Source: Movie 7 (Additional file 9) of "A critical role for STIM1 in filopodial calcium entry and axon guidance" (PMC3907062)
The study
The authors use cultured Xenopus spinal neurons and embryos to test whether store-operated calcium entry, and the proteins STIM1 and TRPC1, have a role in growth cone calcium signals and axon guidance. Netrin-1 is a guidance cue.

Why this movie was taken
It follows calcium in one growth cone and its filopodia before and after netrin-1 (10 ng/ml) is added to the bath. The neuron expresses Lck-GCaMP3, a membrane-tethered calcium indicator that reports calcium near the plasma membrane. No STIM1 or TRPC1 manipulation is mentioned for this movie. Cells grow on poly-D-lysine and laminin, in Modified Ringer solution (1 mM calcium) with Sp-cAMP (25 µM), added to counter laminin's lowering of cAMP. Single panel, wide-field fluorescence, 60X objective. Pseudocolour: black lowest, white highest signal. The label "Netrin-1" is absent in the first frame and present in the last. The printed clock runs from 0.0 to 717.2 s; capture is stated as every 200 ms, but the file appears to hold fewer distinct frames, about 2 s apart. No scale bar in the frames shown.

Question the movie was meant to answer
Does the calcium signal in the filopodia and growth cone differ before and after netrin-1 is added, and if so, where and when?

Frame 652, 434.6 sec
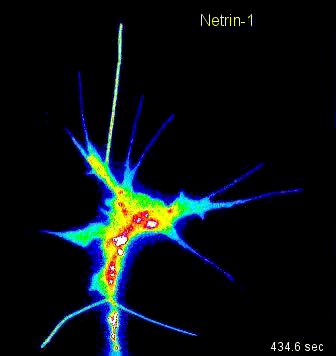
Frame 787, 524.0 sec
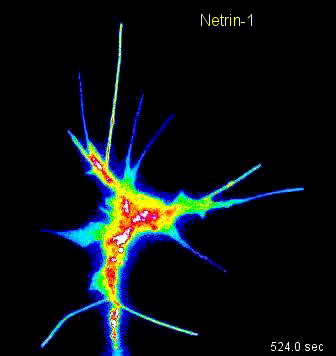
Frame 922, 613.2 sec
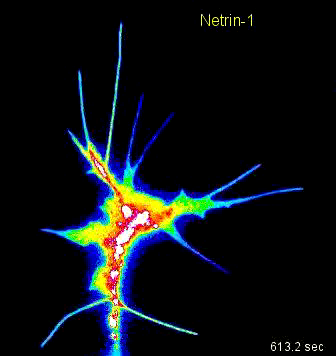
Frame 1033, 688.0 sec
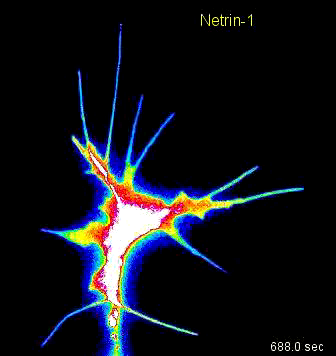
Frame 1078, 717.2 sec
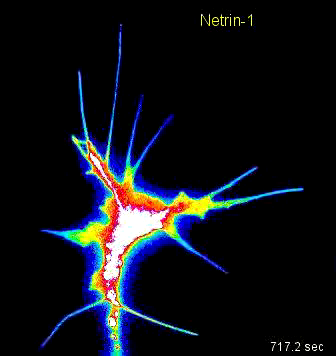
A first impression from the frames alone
A dot of membrane appears to separate from the tip of the most active filopodium. Seen: the shaft is continuous to its tip at 616.0 s. A distinct dot marks the tip at 634.6 s. From 656.0 s to the end a faint dot stays near the original tip position, with a gap between it and the visible shaft. The earlier notes do not mention this. Inference: the shaft may be pulling back from an adhesive tip, leaving a membrane remnant or a tether too thin to see. Beading or local damage after prolonged calcium entry is also possible. Loss of a distal channel site could help explain why this filopodium weakens while the growth cone surges.

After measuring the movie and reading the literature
Nerve-cell feeler pulls back, leaving its tip behind
Late in one netrin-1 recording, the longest finger of a nerve growth cone swells at its end and draws back by about a micrometre and a half, leaving a tiny dot at the old tip position with a dim link of signal between them; this was seen clearly once.

The decisive tests cannot be run here: there is no actin, adhesion or calcium-insensitive membrane label, so whether the tip is stuck down, whether membrane is continuous, and why it happened are all untested. What can be reported is one clear event, in 1 of 5 shortening episodes I scored in this movie and 0 of 5 other movies.

The event itself is real. Until about 626 s the long forward filopodium is unbroken to its tip. A bright bead then swells at the end, the shaft front draws back 8-9 pixels (roughly 1.6 um) by about 670 s, and a spot 2-3 pixels wide stays at the old tip to the end. The image moves by 0.4 px or less, and the dot crosses a likely video keyframe at frame 1000, unlike faint residues elsewhere.

'Separates' needs care. The gap carries signal in 55 of 55 kept frames, more than the blur on the far side of the dot explains, and later holds a second small bead. Blur from the shaft end was not modelled. I read this as a shaft retracting from a held tip and drawing out a thin membrane link (about 65%; about 55% that the link lasted). A severed remnant is the main rival, about 20%.

Evidence against my reading: the dot does fade, by 10-17% over 80 s, which corrects my earlier draft; a separate unidentified speck faded faster, by about 75% in 87 s. The gap is very dim in places, its level resembles that of the intact resting shaft, and the dot position dips in frame 951. Other shortenings in the same movie left no comparable dot.

The proposed link to calcium is not established. Distal signal drops as the bead forms, more than mid-shaft or base, but it had already been falling for about a minute and partly recovers afterwards. The growth cone brightens later; that is order in time, not cause.

Fig 4D, the source figure for this experiment, appears to show this cell but plots three other filopodia; the passages and figures opened do not mention the event. Fragile, beading tips that can be cut when pulled are described in the nearest paper I opened, PMC11257967, with related beads and tip vesicles in PMC9950420 and PMC10585809. What remains new is one example in a Xenopus growth cone under a calcium reporter: modest interest. Actin plus a membrane dye, over many filopodia, would decide.

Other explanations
1. Severed remnant (vesicle or debris), about 20%. For: dim gap, slight fading of the dot, frame 951 dip. Against: gap signal in 55 of 55 frames, later bead in the gap. Not excluded.
2. Local calcium drop in an intact filopodium, about 8%. For: gap luma 13-20 is about that of the intact resting shaft (about 17). Against: a sharp dark stretch between bright parts lasting about 80 s is hard to keep in a continuous tube (inference); the bead moves.
3. Substrate speck uncovered by retraction, about 5%. For: a speck exists near another filopodium at the start. Against: none seen at this tip when dim, frames 1-108.
4. Drift, focus or codec artefact, about 2%: shift 0.4 px or less; persists across a likely keyframe (a check with 17).
Beading or damage from long calcium entry is a possible cause, not an alternative to the event; it is untested. For: this filopodium had long high signal. Against: only the last 1.6 um changed.

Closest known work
Nearest: PMC11257967 (review, opened in passages). Same: protrusion tips poor in actin can bead and be cut, and pulling after contact with the substratum is proposed as a force. Differs: general review; no growth cone calcium movie in what I read.
PMC9950420 (opened in passages): beads and mobile swellings on retraction fibres and membrane tubes under raised tension. Differs: migrasomes and model tubes.
PMC10585809 (opened in passages): macrophage filopodial tip vesicles of 500-1500 nm, left on coverslips. Differs: cell type, vesicle setting.
PMC3337222 (opened in passages): Xenopus spinal growth cones, whole filopodia detach and trigger endocytosis. Differs: whole filopodium detaches.
PMC9068697 (opened in passages): cites cofilin severing during filopodial retraction in non-neuronal cells; a possible mechanism only.
PMC6689027 (abstract only): filopodia adhere to matrix and bear pulling force at tips.
Left as new: one calcium-reporter recording of a tip left behind in a Xenopus growth cone filopodium after long calcium activity. Ten searches were limited to titles and abstracts in PubMed Central.

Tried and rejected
Drift. Pre-existing speck at this tip. Codec residue: residues end near frames 250, 500, 750, this dot crosses 1000. Repeats in the main movie, 5 scored episodes: long forward filopodium, clear dot and gap; fourth filopodium, only a speck already present before it arrived; upper-right early and late, no dot; lower-right, a faint residue that ends near frame 750 and may be codec residue, so not counted. A larger change in the right filopodium falls at the movie splice and was not scored. Isolated-dot hits viewed in Movies 1, 2 and 5 were a branch point or local signal within filopodia; other listed hits lie at clock or label positions or look like free specks and were not all zoomed. My first statement that the dot does not fade was too strong and is withdrawn. A first white-pixel count was zero because the threshold was wrong, redone in a check. Movies 3 and 8 not opened (limit of five).

